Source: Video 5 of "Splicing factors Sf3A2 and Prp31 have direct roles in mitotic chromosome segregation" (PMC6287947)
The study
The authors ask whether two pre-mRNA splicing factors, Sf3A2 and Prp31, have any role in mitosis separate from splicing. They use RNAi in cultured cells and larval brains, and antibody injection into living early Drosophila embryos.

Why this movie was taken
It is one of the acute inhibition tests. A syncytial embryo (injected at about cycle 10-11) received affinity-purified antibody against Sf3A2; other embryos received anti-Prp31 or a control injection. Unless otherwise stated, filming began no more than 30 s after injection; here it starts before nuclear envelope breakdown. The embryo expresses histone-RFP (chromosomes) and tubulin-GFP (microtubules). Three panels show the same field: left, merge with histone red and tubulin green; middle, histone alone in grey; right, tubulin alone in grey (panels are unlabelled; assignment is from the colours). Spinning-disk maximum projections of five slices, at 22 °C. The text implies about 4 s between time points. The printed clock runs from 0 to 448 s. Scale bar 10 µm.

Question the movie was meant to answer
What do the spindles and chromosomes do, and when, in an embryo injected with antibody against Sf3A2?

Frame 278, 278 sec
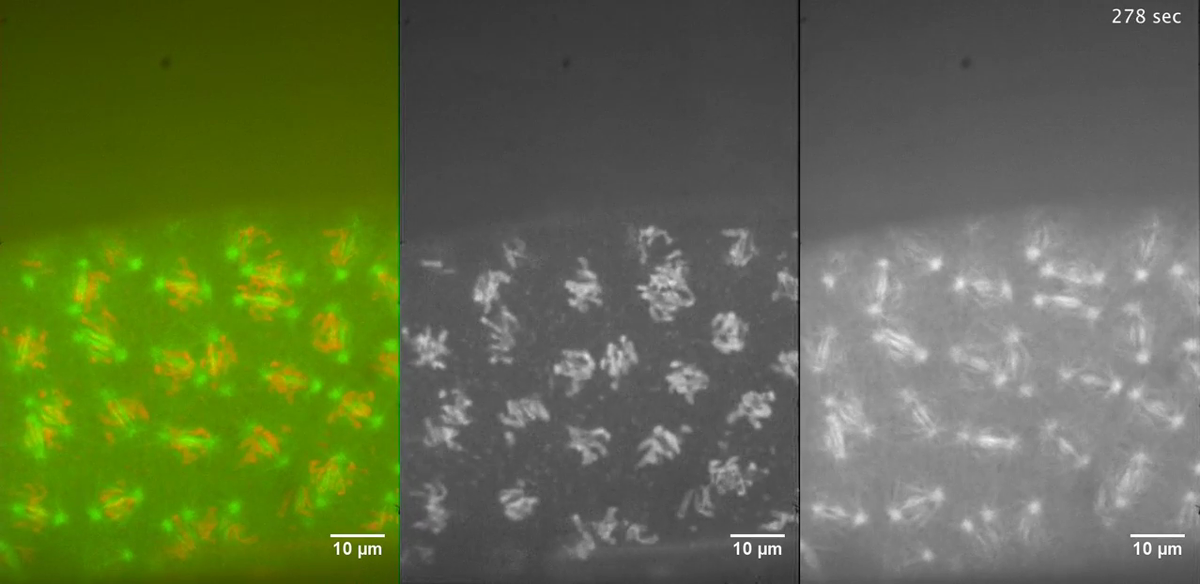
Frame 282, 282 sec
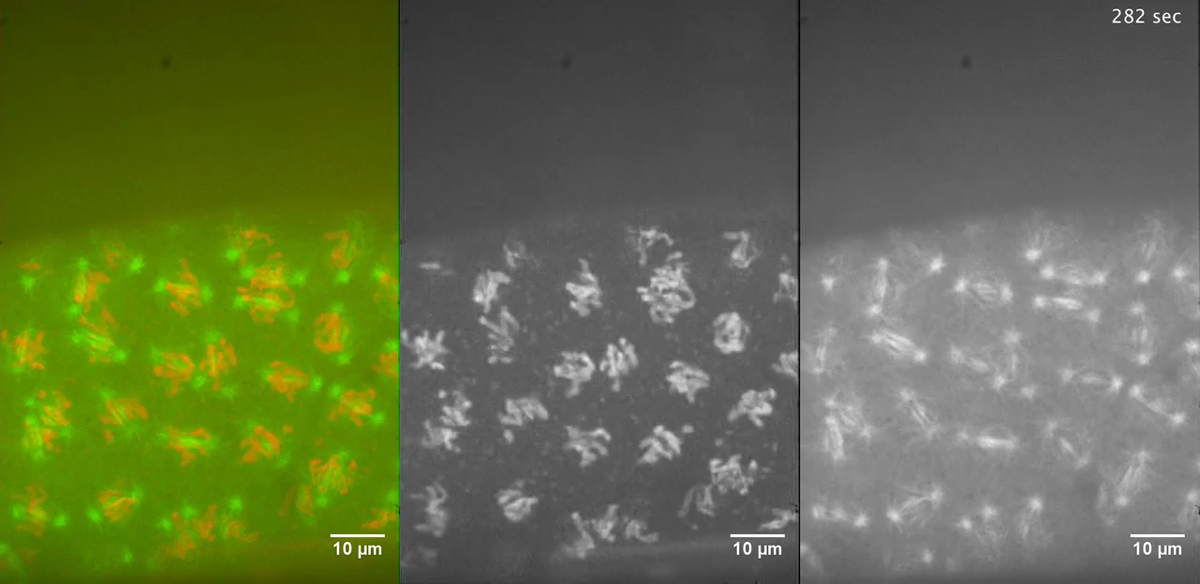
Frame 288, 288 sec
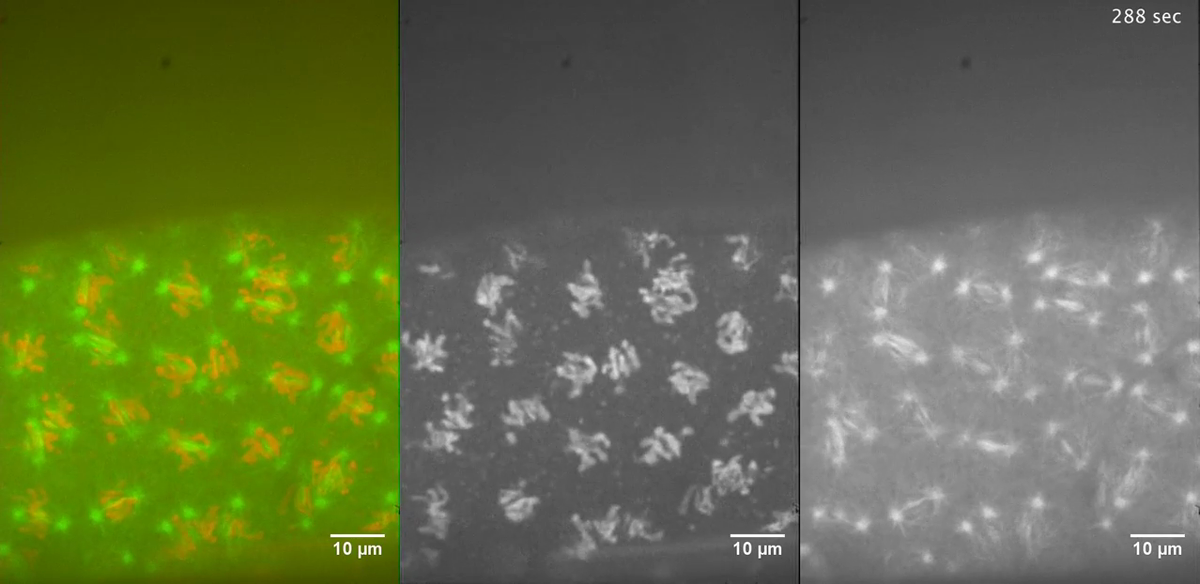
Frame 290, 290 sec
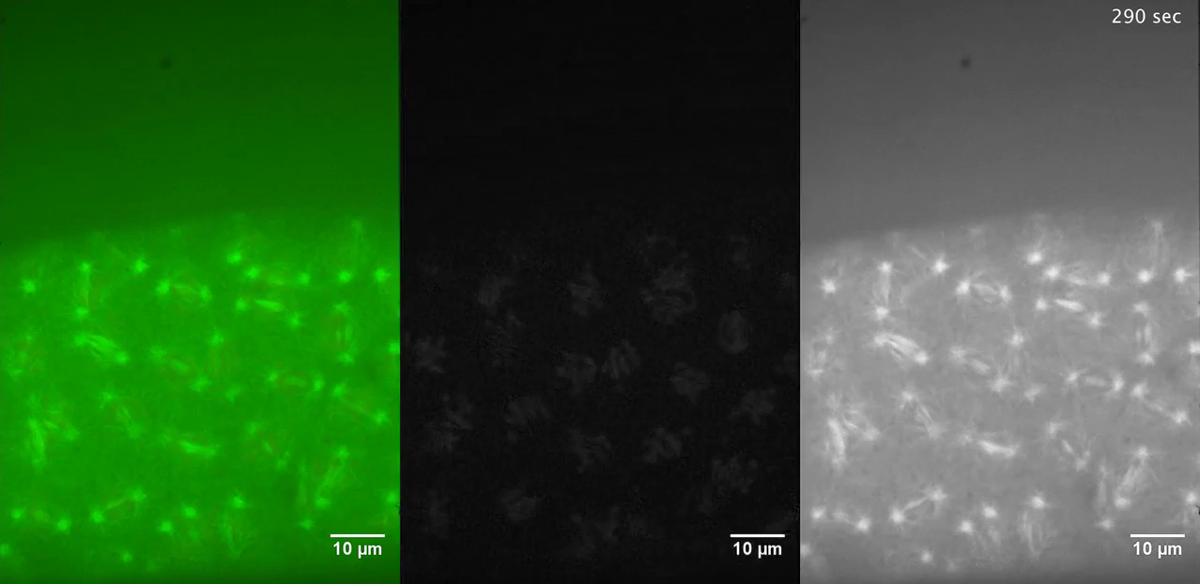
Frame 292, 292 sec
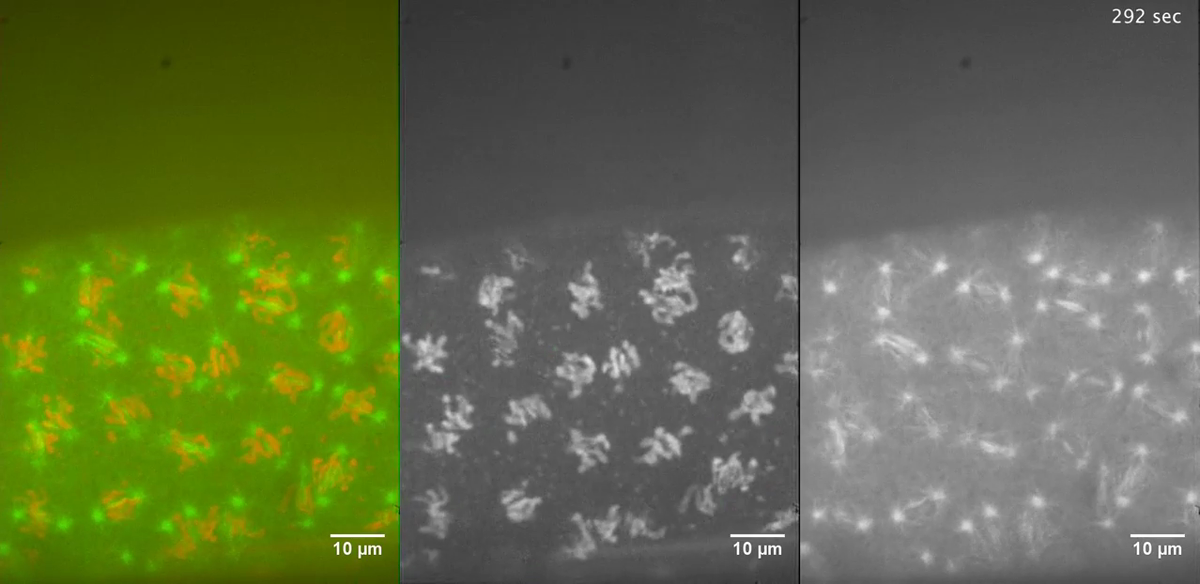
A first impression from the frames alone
Chromosomes turn lengthwise as spindle fibers vanish, with no midzone and no parting. Seen: within about 35 s rods across the field turn roughly parallel to the pole axis, while fibers between the poles thin and are nearly gone by about 330. No two opposed chromatin groups form, no dense band of overlapping microtubules appears between the poles, and the poles do not move apart. Known: anaphase normally replaces the spindle with a stabilized central spindle as sisters move apart. Inference: the cell-cycle clock triggers anaphase but the mechanical part fails. Simultaneous loss of the midzone suggests that Sf3A2 inhibition affects more than chromosome centering, or that a midzone cannot form between unparted chromosomes.

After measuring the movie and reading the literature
Anaphase without chromosome parting or lasting central spindle
In one fly embryo injected with antibody against Sf3A2, the chromosomes of 15 followed spindles swing partly lengthwise and do not part, and the poles stay put as the fibres fade; no dense, lasting central bundle is seen, but a focus jump or missing frames falls just when one would be expected.

What cannot be claimed comes first. That no midzone forms in Video 5 is a judgement by eye. My tubulin measure missed even the visible control midzones, and the image jumps between frames 298 and 302, just when the control's timing predicts a compact midzone. A focus step or missing time points would explain the jump. No midzone, cyclin B or centromere marker is present, so causes are untested.

What is seen, up to frame 298, is a failed anaphase. In 15 tracked spindles the chromosome rods swing towards the pole axis from about frame 240. The index (1 parallel, 0 random) rises from about 0.15 to 0.45, with 14 of 15 positive at 284 and none of 5,000 shuffles as high; it eases to 0.30 by 298. Control anaphase reaches 0.73, so the turn is partial. By eye none of the 15 splits into two groups. Median pole distance is 9.0, 9.3, then 8.5 um, whereas control poles move from 13.7 to roughly 17.7 um, with at least one of six control tracks faulty. Tubulin between the poles drops from 1.41 to 1.10 times background before the jump. Several spindles still keep a loosened central bundle at 298, so the fibres have not vanished by then.

Poor parting recurs in 3 of 3 other antibody movies and not in the one control. It varies: in Video 7 chromatin is stretched into dumbbells and at least one pair of nuclei parts. None of the three shows a dense, lasting midzone by eye, but Video 6 has short mid-spindle fibres, freed from the poles, that then fade. An aborted central spindle describes this better than none at all.

The source paper reports the main result: complete failure of segregation, with decondensation and coalescence. Its Methods time anaphase by fibres leaving the centrosomes 'in preparation of central spindle formation', and Figure 4A shows the stages. Supplements 1 and 2 of Figure 4 agree; supplement 3 and the source data were not opened. I found no comment on the embryonic midzone. The paper's S2 cells do gather Feo over unseparated chromosomes, pictured for Prp31 RNAi, so the idea that unparted chromosomes preclude a midzone is not general.

The nearest paper opened is the source itself. Mars-mutant and membrane-disrupted embryos differ in kind. What remains new is small: a measured partial alignment without elongation, and an unproved lack of a lasting midzone. Value: low to modest.

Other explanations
The rivals concern the missing midzone and are not exclusive.
(a) Chromatin in the middle prevents a midzone: 30%. For: in Video 7 bridging chromatin, no bright midzone. Against: Feo midzone over unseparated chromosomes in S2 cells.
(b) Direct effect of the antibody on spindle fibres: 25%. For: both proteins bind microtubules; spindles are short beforehand. Against: the same proteins are needed at kinetochores, and nothing here separates the two.
(c) Focus step or depth hides a midzone in Video 5: 25% for the midzone part, 5% for the failure to part. For: jump at 298-302, at the expected time, towards sharper asters. Against: Videos 6 and 7 also lack a dense one by eye (not tested for focus jumps); parting was absent before the jump.
(d) General damage or phototoxicity: 8%. For: one embryo per movie. Against: Video 4 divides; the paper reports that anti-Dgt6 gives a different phenotype.

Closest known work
PMC6287947 (opened; source) is the nearest: same movie, failed segregation and fibre release reported. Left over are only the measured partial rod alignment, unchanged pole distance, and the undiscussed missing lasting midzone.
PMC3617137 (opened, passages; Mars): fly embryos with abnormal spindles and failed segregation; centrosome detachment dominates.
PMC9671068 (opened, passages; endoplasmic reticulum disruption): short spindles, but sisters still separate.
PMC6261614 (opened, passages; anti-Chromator injection): arrest before nuclear envelope breakdown.
PMC5451211 (abstract opening only; condensin I removal): sister intertwining as another reason for not parting.
PMC3080273 (abstract opening only): normal anaphase B switch in embryos.

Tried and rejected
Full lengthwise turning: rejected (0.45 against 0.73 in control). Mid-axis tubulin as evidence for an absent midzone: rejected, because it fails its positive control. Fibre loss as a pure focus artefact: rejected, since tubulin fell from 1.41 to 1.10 before the jump. Chromatin shape after frame 300: not used. 'No parting' for all antibody embryos: rejected by Video 7. 'No midzone of any kind': rejected, given residual or detached mid-fibres in Videos 5, 6 and 7. Pole lengths before 236: discarded.

